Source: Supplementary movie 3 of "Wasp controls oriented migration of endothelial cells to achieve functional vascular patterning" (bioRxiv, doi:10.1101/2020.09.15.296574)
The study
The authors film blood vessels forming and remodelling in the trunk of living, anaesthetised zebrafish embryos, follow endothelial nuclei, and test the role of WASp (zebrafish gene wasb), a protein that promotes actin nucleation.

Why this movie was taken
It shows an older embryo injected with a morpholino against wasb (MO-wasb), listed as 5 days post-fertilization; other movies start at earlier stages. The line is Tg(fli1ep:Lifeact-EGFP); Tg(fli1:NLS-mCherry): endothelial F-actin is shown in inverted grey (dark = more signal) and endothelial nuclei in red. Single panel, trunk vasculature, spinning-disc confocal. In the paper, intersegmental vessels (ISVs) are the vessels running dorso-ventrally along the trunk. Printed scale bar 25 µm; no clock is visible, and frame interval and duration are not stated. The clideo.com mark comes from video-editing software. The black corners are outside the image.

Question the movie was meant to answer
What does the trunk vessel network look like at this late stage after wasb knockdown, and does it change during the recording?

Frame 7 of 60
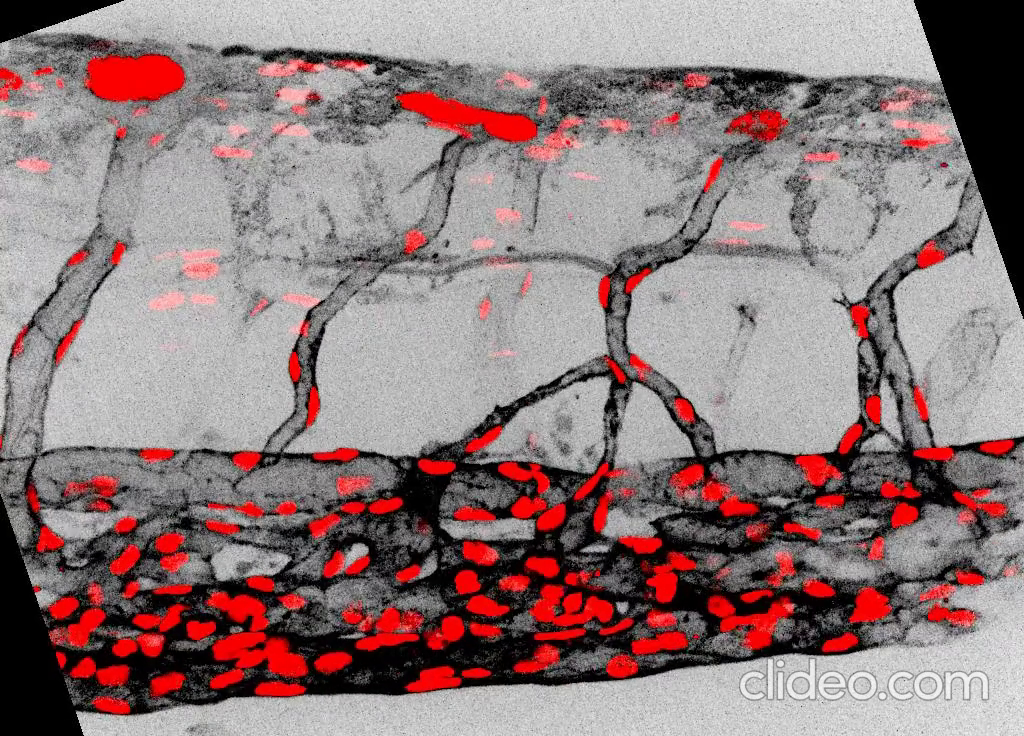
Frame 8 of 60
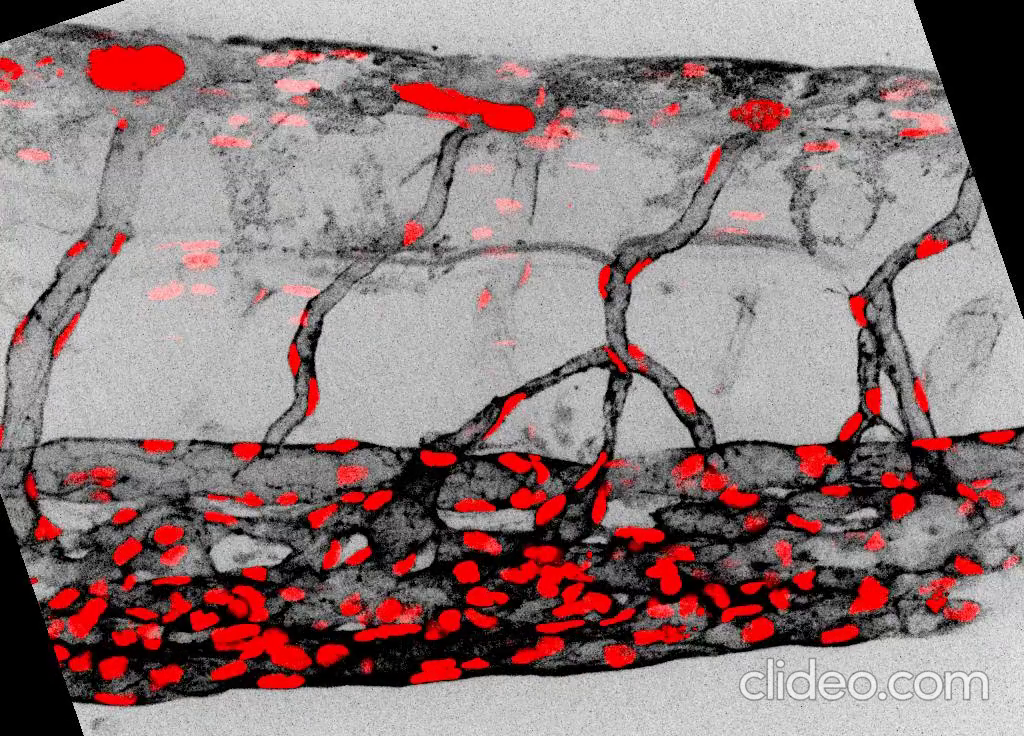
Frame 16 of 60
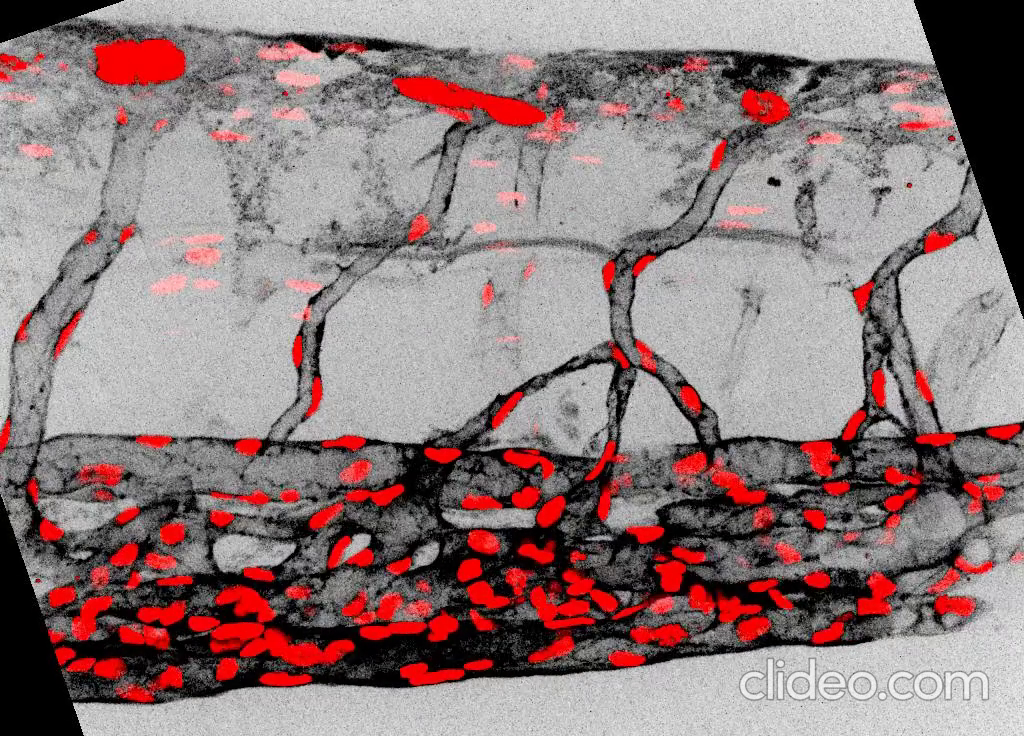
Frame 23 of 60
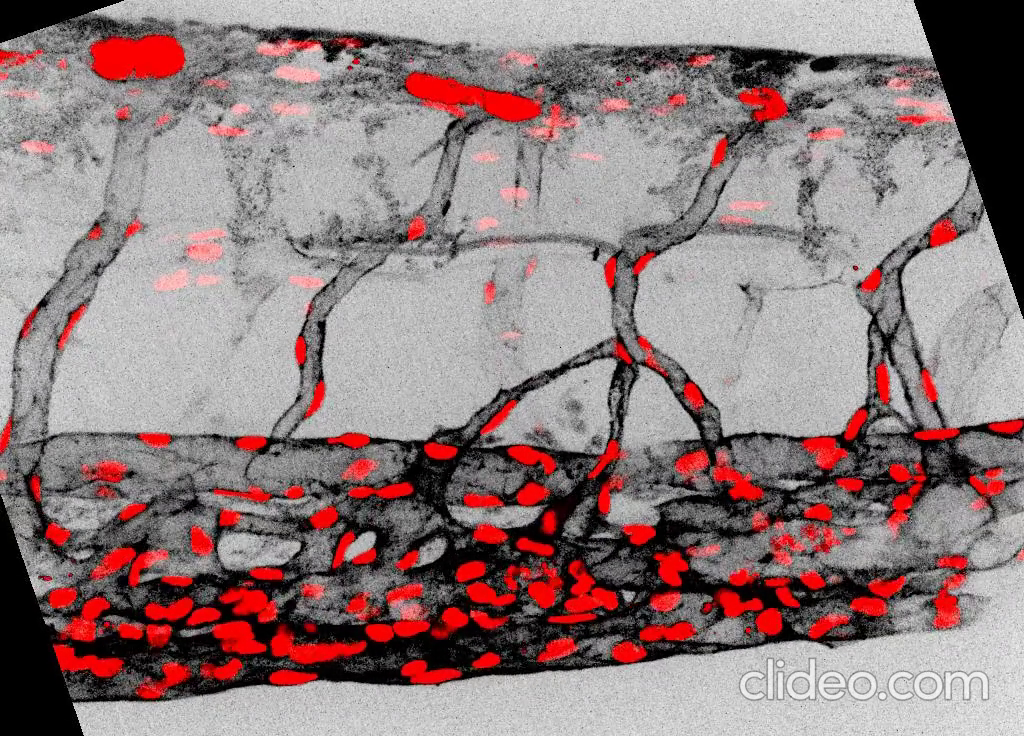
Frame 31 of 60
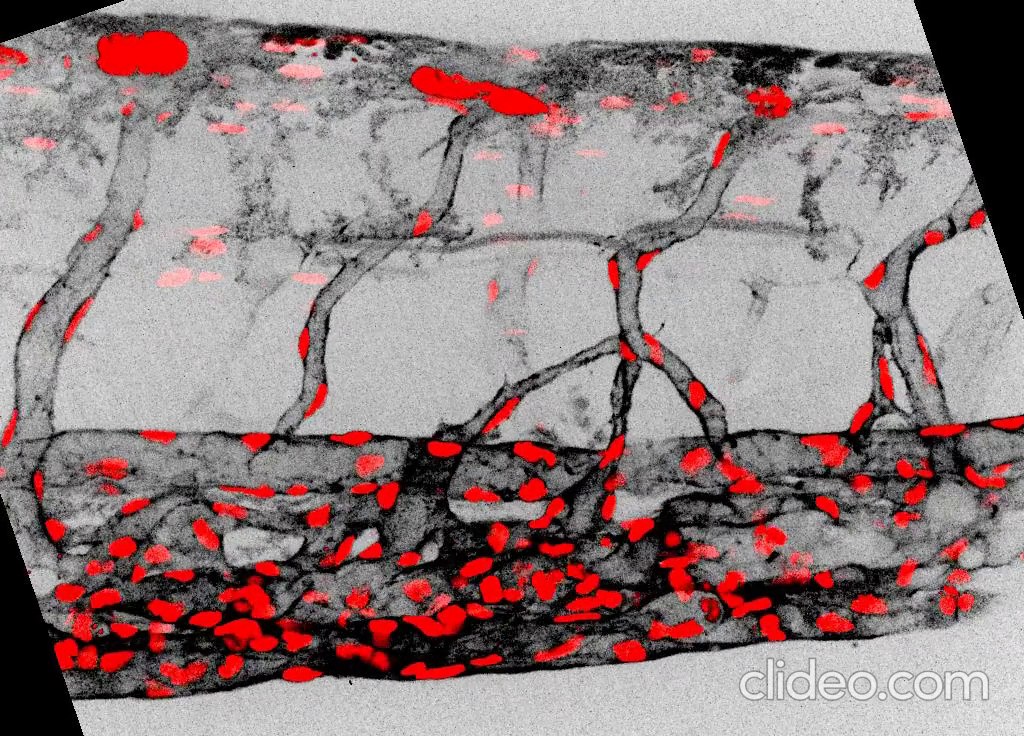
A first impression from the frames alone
A nucleus reverses direction in a surplus root and probably leaves through its base, and the shaft stays attached. The nucleus climbs about 10 µm (7–9), drifts back, stretches until it touches the base nucleus at frame 55, and is gone from the shaft at frame 56, when an elongated nucleus appears below the base nucleus. Both root walls and both attachments persist through frame 60. Losing a nucleus is often taken as a step in regression, but here it does not produce collapse within the movie. Inference: the cell oscillates because flow or polarity cues in a three-rooted vessel conflict, or because loss of WASp weakens persistence. It may also have pushed the base cell onward instead of passing it.

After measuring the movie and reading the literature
A nucleus leaves a surplus vessel root's shaft
In one wasb-knockdown zebrafish embryo, the only cell nucleus in one leg of an abnormal three-legged trunk vessel moves up, drifts back and then slips out through the leg's base, and the empty leg stays attached and open for the five frames left in the film.

The tests that would give this event a cause could not be run: there is no flow measurement, membrane label, depth information, stage-matched control or film beyond frame 60. What follows is one nucleus in one root of one embryo.

In this wasb morphant the central intersegmental vessel stands on three roots, and the oblique one has a single nucleus in its shaft. Measured from the base nucleus, it is 11.3 µm away at frame 7 and 21.9 µm at frame 9, then drifts back to 12.5 µm by frame 37, with a smaller rise at 49-53. The reference nucleus rules out embryo jerks as the cause. At frame 55 it is drawn out and touches the base nucleus; at 56 the shaft is empty and an elongated nucleus lies just below.

Leaving the shaft is not leaving the vessel. The nucleus lies in the band that continues the root across the aorta and closes up against the base nucleus by frames 59-60. Passing is favoured over pushing by position and trajectory, but the areas lean slightly towards pushing.

The shaft stays walled and attached for the remaining five frames. It may also widen: all six outer-edge readings rise at frame 55, the best from 2.99 to 3.88 µm. However, only three exceed earlier steps in the same shaft, one of them clearly. Sister roots do not rise by absolute edge but do by half-height, and a first relative-threshold measure gave -0.2 µm. Widening is therefore probable, not secure, and its link to nuclear exit is only a coincidence in time.

Reversal is not special to this root: the middle root's nucleus swings about 9 µm both ways, making 2 of 3 roots. Nor can it be assigned to wasb loss, since 4 of 19 automatic tracks in the control movie reverse by 8-14 µm, at an earlier stage and with possible swaps.

The paper uses this movie only for persistence of three-way connections. Figures 2 and 3 and Supplementary Figure 3 do not follow this event; Fig 3D's absence of emigration to the vein is not contradicted. The nearest known work is Lenard 2015, where nuclei leave surplus branches that then collapse, with lumens sometimes breaking beside the nucleus and re-inflating. What remains new is a single case in which exit is not followed by collapse within five frames.

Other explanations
1. The shaft nucleus pushed the base cell onward and replaced it (about 20%): areas lean this way; the shaft still ends without a nucleus.
2. Nucleus still in the shaft at another depth, or two unrelated nuclei (about 5%): no red remains and contact at frame 55 is continuous; no z-stack.
3. Ordinary nuclear wandering unrelated to wasb: live, and favoured over a wasb effect on present evidence. MO-Ctr movie 1 has 4 of 19 tracks reversing by 8-14 µm, at an earlier stage and not all hand-checked.
4. Early regression cut off by the end: not excluded, only 5 frames follow. No narrowing is seen by the outer-edge measures.
5. Widening from flow redistribution, focus or threshold: live. Absolute-edge values do not rise in sister roots, but half-height values do (+0.44, +0.23), so a shared imaging change is not fully excluded.
6. A non-endothelial fli1-positive cell: the flat nucleus in the wall argues against it; membranes are not labelled.

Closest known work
Nearest: PMC4401649 Lenard 2015 (opened at matching passages). Same: nuclei move away from surplus segments; a lumen may break beside the nucleus, deflate and inflate again. Persistence is also known (13% remained in wild type). Differs: there, regression by lumen collapse; here no collapse in the 5 frames after exit. What is left as new is only this order of events in one three-rooted ISV.
PMC8918813 (opened at matching passages): published version, same Movie 3, same statement of persistence; no event of this kind in what I read.
PMC4401640 Franco 2015 (opened at matching passages): regression by polarised migration from low-flow segments, including ISVs; proposes a metastable plexus with balanced movement, which would cover back-and-forth wandering.
PMC3795766 Kochhan 2013 (opened at matching passages): nuclei leave or die as a Y-shaped eye vessel prunes; lumen collapses.
PMC6294260 Weijts 2018 (opened at matching passages): migration against flow in venous ISVs; flow not measured here.
PMC6119192 (abstract only): oscillating junctional lamellipodia, subcellular.

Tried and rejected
Drift as the cause of the 7-9 climb: rejected by base-referenced distance. Relative-threshold width (-0.2 µm): set aside because it keeps one wall when the lumen clears, but it is a negative result and the replacement measure was chosen after seeing the kymograph. Half-height widths fail in the trunk. The left-ISV width series is unusable because its profile drifts off a faint vessel. The claim that only this shaft widens is dropped to 'absolute-edge measure only'. Automatic tracks in movie 1 were not all hand-checked. No speeds are given because movie 3 has no clock. A wasb-specific cause was rejected as unsupported.

